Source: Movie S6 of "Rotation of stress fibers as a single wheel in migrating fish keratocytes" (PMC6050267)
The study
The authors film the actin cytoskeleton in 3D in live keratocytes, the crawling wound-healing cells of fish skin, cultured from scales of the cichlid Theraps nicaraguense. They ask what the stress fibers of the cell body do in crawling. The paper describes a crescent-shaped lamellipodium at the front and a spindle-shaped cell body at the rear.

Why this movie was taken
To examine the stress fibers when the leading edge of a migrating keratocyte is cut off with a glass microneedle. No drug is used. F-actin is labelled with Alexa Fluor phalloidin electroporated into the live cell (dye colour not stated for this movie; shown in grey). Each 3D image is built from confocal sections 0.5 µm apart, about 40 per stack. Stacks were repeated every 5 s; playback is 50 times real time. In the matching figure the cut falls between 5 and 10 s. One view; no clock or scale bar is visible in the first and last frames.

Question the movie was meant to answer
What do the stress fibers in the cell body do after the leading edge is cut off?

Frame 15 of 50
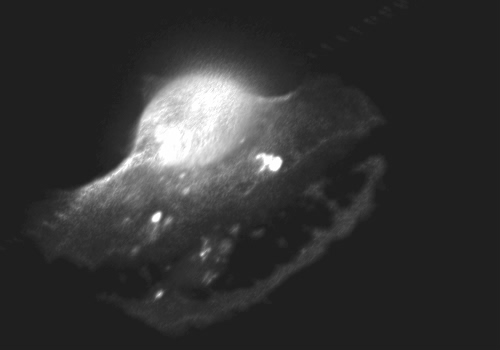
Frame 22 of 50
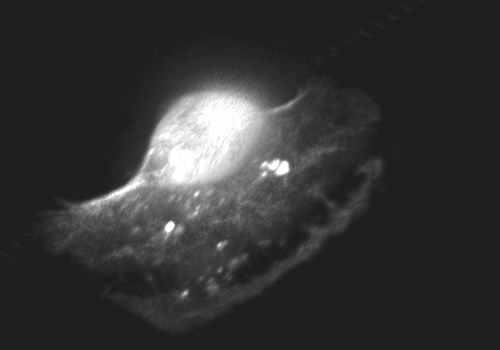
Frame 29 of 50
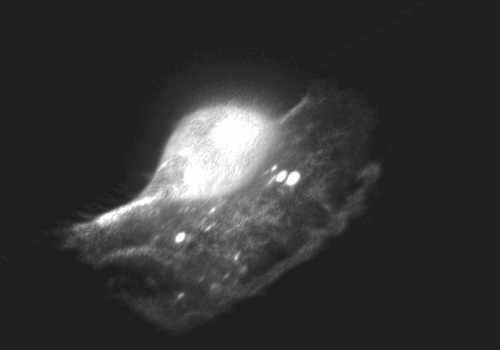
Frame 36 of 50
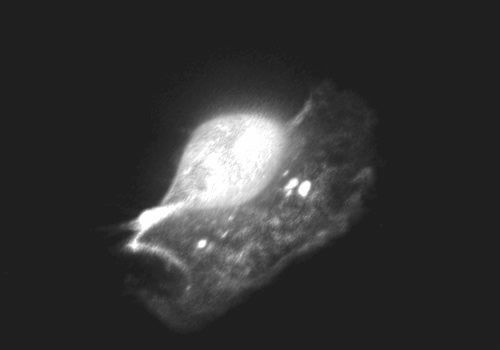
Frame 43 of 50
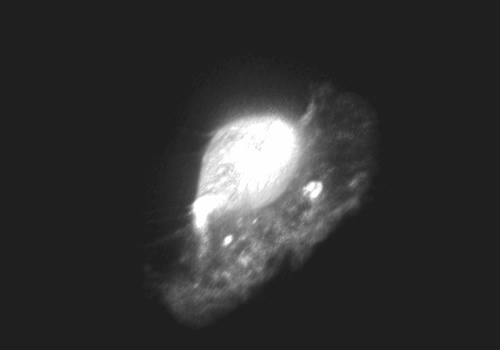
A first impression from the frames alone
The body keeps moving into a nearly stationary outline, so translocation separates from net protrusion. Seen: from about frame 15 the outer margin of the near flank, the end of its short rear bundle and most of the severed crescent stay almost fixed. The body meanwhile crosses much of the space toward them, even after the regrown sheet has met the crescent and little free front remains. Established: in steady keratocyte crawling, front and body speeds are matched, as in frames 1-8. Inference: the body can move itself forward over or through an anchored lamella for more than 100 s with little net protrusion. This supports a body-driven step better than the cut itself does, because a front regrew within about 10 s. The final slowing would then mark exhausted anchored lamella rather than loss of a protrusive pull. Pulling by contraction toward fixed adhesions remains possible without any rolling.

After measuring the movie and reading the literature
Cell body keeps advancing after its front stops
In one crawling fish skin cell, the front regrew at full speed after being cut off, stopped when it reached the cut-off piece, and the cell body then kept moving toward that stopped edge for nearly two minutes, ever more slowly and increasingly sideways as one tail pulled in.

What could not be tested comes first. This is one cell in the only cut movie, out of 11 experiments the authors made. No movie blocks regrowth, measures traction or labels myosin, so the cause of the motion is open.

A keratocyte normally advances front and body together. Here they were matched before the cut (5.0 and 4.9 pixels per 5-s frame, roughly 7 µm/min; a check, scale estimated from Fig. 3F), as in two of two uncut cells measured. The first reader proposed that after the cut the body moved into a nearly fixed outline for more than 100 s, separating translocation from protrusion.

For the first phase this fails. The fixed lower outline is the severed crescent, not the cell. Behind it the cell's own new front crosses the gap at 4.85 pixels per frame in frames 10-20, faster than the body at 2.96, and meets the crescent at about frames 26-28. The body had already slowed by about 30% at the cut.

For the second phase it holds. From frame 28 to 50 the outer edge shows no net advance on 17 of 17 lines, while the body moves about 50 pixels, near 6 µm. Forward steps occur in 22 of 22 intervals at two thresholds and 17 of 22 at a third. The right flank is static, so the stage did not drift. But about half the displacement is sideways, with a surge as the left tail retracts, and the lower-left crescent slides with it. Forward speed decays from 2.1 to 0.8 pixels per frame.

Does the body still roll? Its texture runs ahead of its outline in 12 of 12 intervals after contact, as before the cut. However, the same test also gives some excess in the blebbistatin movie, where the authors saw no rotation, so it is suggestive only. Lamellar actin near the crescent drifts weakly rearward, which allows either contraction or hidden assembly.

The best account is contraction-powered catch-up onto lamella already laid down, with rolling's share unknown. The source paper reports continued stress-fiber rotation, but Fig. 3F ends at 30 s and regrowth is not mentioned. That matters because regrowth weakens the cut as a test without frontal polymerization. The general result is old: a 2025 review credits Anderson and colleagues with body translocation after cytochalasin arrest, and now favours steering over propulsion for rotation. What remains new is one drug-free example with a time course.

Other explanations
These are sub-mechanisms or alternatives, not a set summing to 100%.
1. Contraction toward fixed adhesions plus tail retraction, rolling passive. For: turn toward immobile right flank, surge with tail release, deceleration. Against: nothing decisive; the texture moving ahead fits it too. About 45%.
2. Rolling wheel as driver (authors' view). For: texture ahead of outline in 12 of 12 intervals after contact. Against: that test also gives some excess in S7; body slowed at the cut; the same laboratory's 2025 review says rotation most likely gives no propulsive force. About 20%.
3. Hidden assembly at the stalled front. Net advance is excluded at the detection threshold (17 of 17 lines), but assembly balanced by weak rearward flow is not; network contraction gives the same flow. About 20%.
4. Tracking or drift artefact. Static flank, three thresholds and tail-free rear edge argue against it. The lowest threshold is noisier (17 of 22 forward steps). Under 5% for the phase-2 advance.

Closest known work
PMC12582641 (review, opened) is nearest: it says Anderson et al. 1996 saw keratocyte cell-body translocation continue after cytochalasin B arrested lamellipodial protrusion, and saw particles rotate. Same: the body can advance without protrusion. Left as new: a drug-free instance with front regrowth, a stop at the cell's own severed piece, and a time course. Anderson 1996 and Svitkina 1997 were not found in the open search and not read.
PMC6050267 (source, opened): rotation continues after the cut; body against front not measured.
PMC3086868 (abstract only): protrusion and retraction normally coordinated.

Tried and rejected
Simple body centroid: inflated at f33-45 by tail absorption, replaced by inscribed-circle centre and checked by tail-free rear edge. Stage drift: rejected. Bleaching: small. Texture excess as proof of rolling: rejected as non-specific after the S7 control. Texture after f40: saturated. Single-line front positions jump at debris, so medians over lines were used.

